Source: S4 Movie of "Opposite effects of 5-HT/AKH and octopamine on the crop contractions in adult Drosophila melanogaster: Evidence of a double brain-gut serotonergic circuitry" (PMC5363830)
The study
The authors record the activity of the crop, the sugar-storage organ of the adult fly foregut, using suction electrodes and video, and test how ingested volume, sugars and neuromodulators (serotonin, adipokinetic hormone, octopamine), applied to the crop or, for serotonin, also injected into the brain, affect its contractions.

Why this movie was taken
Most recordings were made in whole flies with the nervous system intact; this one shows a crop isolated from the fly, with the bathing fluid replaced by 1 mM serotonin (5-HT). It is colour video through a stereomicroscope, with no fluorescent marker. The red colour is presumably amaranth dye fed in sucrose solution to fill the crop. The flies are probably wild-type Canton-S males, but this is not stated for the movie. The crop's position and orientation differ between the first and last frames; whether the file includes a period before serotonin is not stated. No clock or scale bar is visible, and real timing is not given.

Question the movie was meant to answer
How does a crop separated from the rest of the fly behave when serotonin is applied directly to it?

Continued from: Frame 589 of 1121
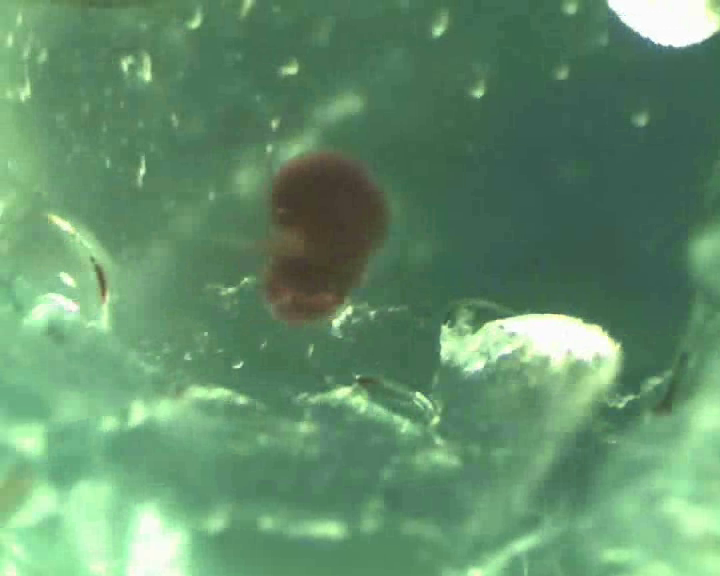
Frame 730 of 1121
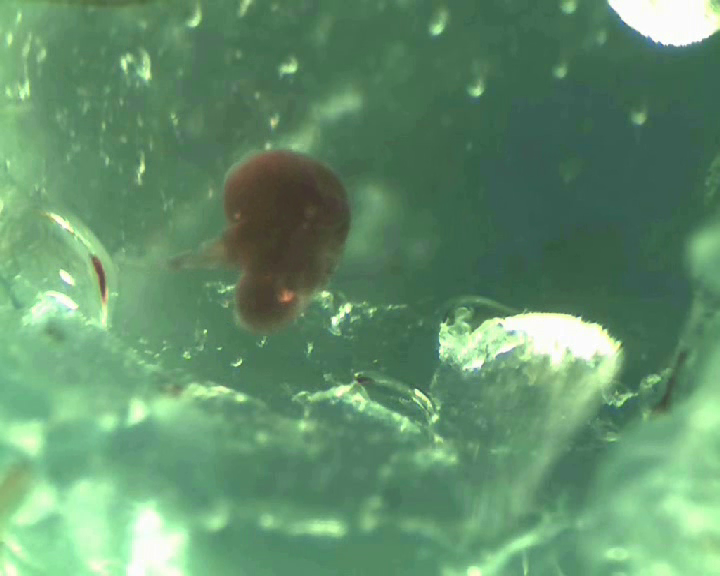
The isolated crop's muscle is now contracting rhythmically in serotonin. The neck of the smaller lobe cuts in on the duct side and opens again, over and over: about eight contractions by the end of the interval, roughly one every 15 frames. Each cycle moves the neck wall by more than a tenth of the sac's width, far beyond the variation seen in saline. This settles the tightening suspected in the last note, since a change of focus would not repeat and reverse.

When the neck tightens, the large lobe's pole and the wall opposite the duct usually move outward in step. Fluid pushed across the waist into the larger lobe would do this, although the sac may also rock as its muscle pulls. The lower part of the wall opposite the duct puckers into small scallops, as patches of the muscle net shortening over a fluid-filled sac would produce.

A brief early jolt moves the whole scene. The sac then drifts toward the duct side, by about a third of its width, while the bubbles stay still. That drift is probably residual flow or pull along the duct, but the rhythm continues after it stops, so flow alone does not explain it. The haze at the notch resolves as a tapering strand that shifts with the contractions, supporting its identity as the duct.

Without brain input, serotonin probably acts on muscle or surviving terminals; the blowfly crop's rhythm is also thought to arise in the muscle itself (PMC3841069). The sac stays full with no dye plume.

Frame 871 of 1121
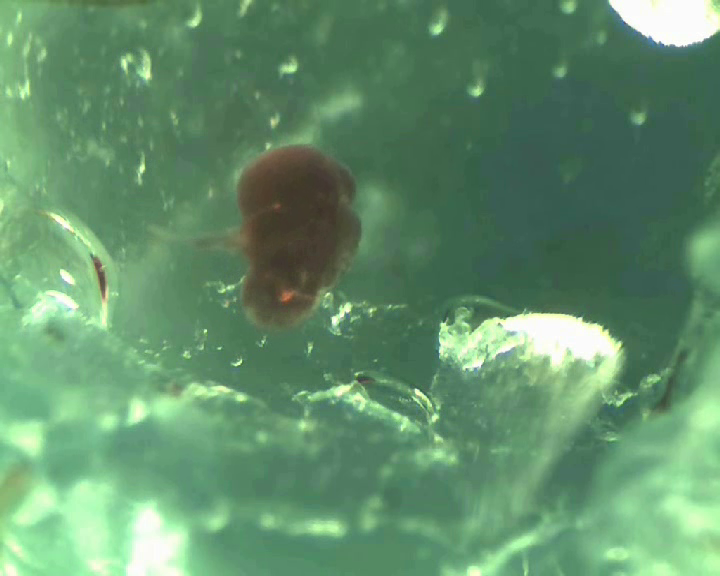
The isolated crop's muscle keeps contracting rhythmically in serotonin, somewhat more slowly, while a longer-lasting fold builds in the large lobe. The smaller lobe's neck tightens and opens about six times, now roughly every 20 to 25 frames instead of 15, with excursions about as large as before. The broad and narrow forms of that lobe are the two phases of this cycle.

On top of the rhythm, the large lobe's wall opposite the duct first flattens, then folds into a notch that deepens and persists. A faint crease also appears across the lobe from the duct side, as a band of shortened fibres in the muscle net would produce. The fold shifts outward with most neck contractions but does not disappear between them, so slow tone and fast rhythmic contraction seem to act together. Neck and large-lobe wall still tend to move in the same cycle, so the contraction is partly coordinated even without the brain, perhaps by spread through the muscle net or by pressure in the shared fluid.

The duct strand moves with its base while nearby bubbles stay still. Slow rolling could have exposed the new fold, but it explains the repeated neck contractions less well.

No dye plume appears and the sac stays full: contraction probably moves fluid between the lobes without opening the outlet.

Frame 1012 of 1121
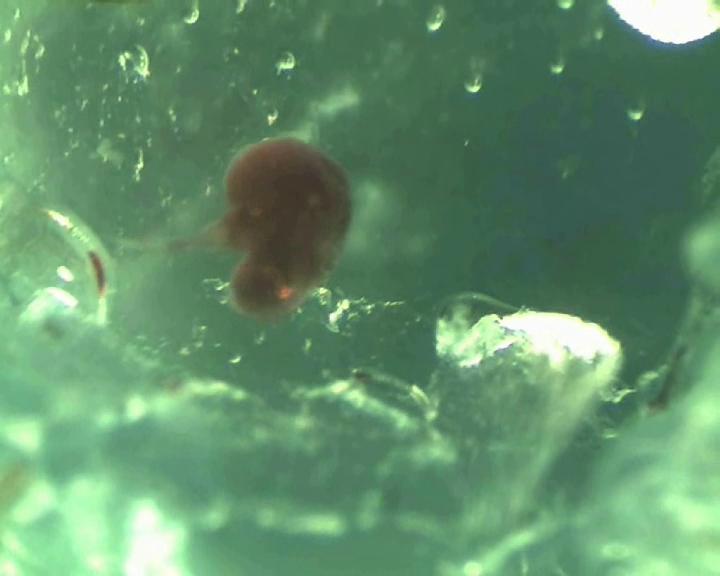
The isolated crop's rhythm nearly stops during this interval, even though nothing shows serotonin being removed. The neck of the smaller lobe contracts at the start and strongly once more about 40 frames in. As that contraction relaxes, the notch in the large lobe's wall opposite the duct becomes shallower over about 20 frames and fills out until that wall is smoothly rounded, and the crease from the duct side fades. The sac also moves toward the duct relative to the still bubbles. The fold was therefore reversible, not damage or a locked spasm, and it was lost together with the fast rhythm. Release of tone, with fluid pressure pushing the wall back out, would explain this, although some rolling may contribute.

For about 90 frames only weak neck movements follow. Then one isolated, strong contraction cuts the duct-side neck in sharply, making the smaller lobe rounder and more separate at the end. The muscle can therefore still contract, so the pause is not simply exhaustion. A pause between bursts, receptor desensitisation or a fall in drive are possible. The scene is jostled late in the interval and bubbles shift too, so small movements there are not evidence of muscle activity; the rhythm had already failed before that.

Both lobes stay full and no dye plume appears, so the activity has reshaped the crop without obvious emptying.

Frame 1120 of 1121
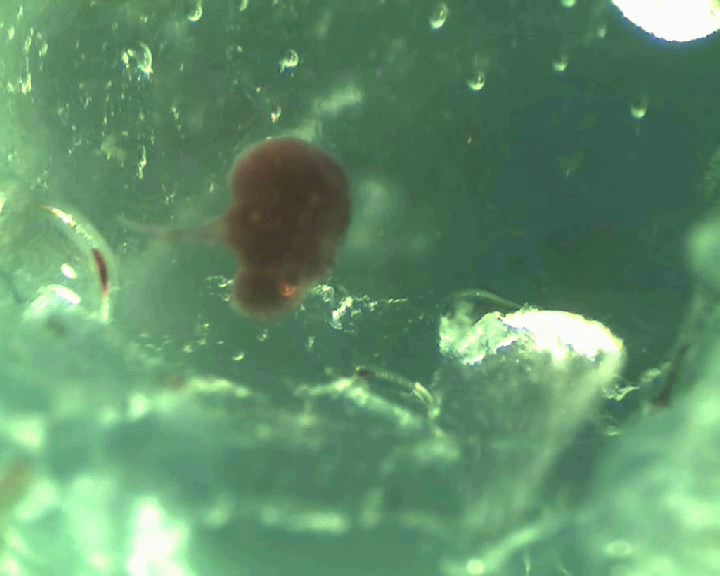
The isolated crop relaxes from its last contraction and then stays almost still to the end of the movie. The sharp duct-side neck of the smaller lobe opens within about 10 frames, leaving a shallower notch and a somewhat flatter lobe, as expected when encircling fibres let go and fluid pressure spreads the wall. No comparable contraction follows in the remaining 100 frames. Only slight flutter of the neck and duct base continues and fades, although softer focus makes the faintest movements harder to see. The small shift soon after the contraction is shared with the bubbles, so it is movement of the scene.

The response to serotonin therefore looks like a bout of rhythmic contraction that subsides, not steady pumping. In the paper's intact fly without added serotonin, the crop also contracts in bouts separated by pauses of about 200 frames, so this quiet could be such a pause. Desensitisation of serotonin receptors, loss of tone or decline of the preparation would look the same here.

Set against the quiet saline record, the bout suggests that serotonin can excite the crop without the brain, through receptors on muscle or surviving nerve endings. Handling and fluid flow remain possible contributors, since no saline-exchange control is shown. The sac ends as full as before, with no dye plume, so this activity has not visibly emptied it; the outlet probably still resists.

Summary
The crop is a muscle-wrapped sac that stores sugar. In the intact fly, wall contractions and duct valves return its contents to the midgut under nervous and hormonal control. Here the crop is isolated, so only its own muscle and perhaps severed nerve endings can act. Real timing is not given, so times are frame numbers.

In saline (frames 1–418) the filled, bilobed sac stayed still, with no travelling constriction or obvious emptying. A disturbance and change of scale (about 427) left it intact. When serotonin was supplied (about 499–523), the crop was carried across the bath and turned, so shape changes then could not be read as contraction. More handling followed (about 562–589), and the view returned to about the original magnification.

From about 620 to 911 the crop contracted rhythmically, about 16 times. The smaller lobe's neck cut in and reopened every 15 frames or so at first, then every 20 to 25, and the large lobe's wall usually moved in step. A slower fold formed in the large lobe from about 760 and filled out by about 930. The rhythm then nearly stopped. One isolated strong contraction came at about 1013, and the crop was almost still to the end. No dye plume appeared, so this activity reshaped the sac without visibly emptying it.

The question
The isolated crop, quiet in saline, produces a bout of rhythmic contraction after direct serotonin, which then subsides, so excitation does not seem to need the brain. The movie answers the question partly. Frames 1–418 give the quiet baseline and 499–508 the serotonin supply. The best evidence is about 640–911, where neck and large-lobe wall move repeatedly while nearby bubbles stay still.

Flow or handling could have triggered the contractions, and rolling may add to the shape changes. The view and orientation changed, and no saline-exchange control or washout is shown. Intervals can be counted in frames but not converted to a rate, and the movie cannot separate muscle receptors from surviving nerve endings. Other work reports spontaneous contractions in crops of this species and an in vitro assay in a related one (PMC5681264), so the stillness in saline need not hold for every preparation.

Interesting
1. The rhythm subsides although serotonin is not visibly removed: regular to about 911, one strong contraction at about 1013, then quiet. In the paper's intact fly without added serotonin, the crop also works in bouts with pauses of about 200 frames, so this may be a pause. Desensitisation or decline would look the same. Confidence is high that activity falls, low about why. A longer recording with constant perfusion, then a fresh serotonin dose, would separate these.

2. Fast contraction and slow tone coexist: the neck cycles while a fold in the large lobe lasts more than 100 frames and is lost as the rhythm fails (about 760–930). Neck and large-lobe wall tend to move in step, so some coordination survives without the brain, by spread through muscle or by fluid pressure. Confidence is moderate, because rocking and rolling contribute. Calcium imaging in crop muscle of a pinned organ would test whether excitation spreads.

3. The crop reshapes without visibly emptying, though its duct is apparently cut. The outlet may stay closed or resistant, so emptying may need separate valve relaxation; in the blowfly, crop lobe muscle and a duct pump are not always equivalent and may be under different controls (PMC3841069). Confidence is moderate that no large leak occurred, but low about the cause, since a collapsed or blocked duct would look the same. Measuring dye released into the bath and pressure in the sac, with the duct cannulated or left closed, would separate these.

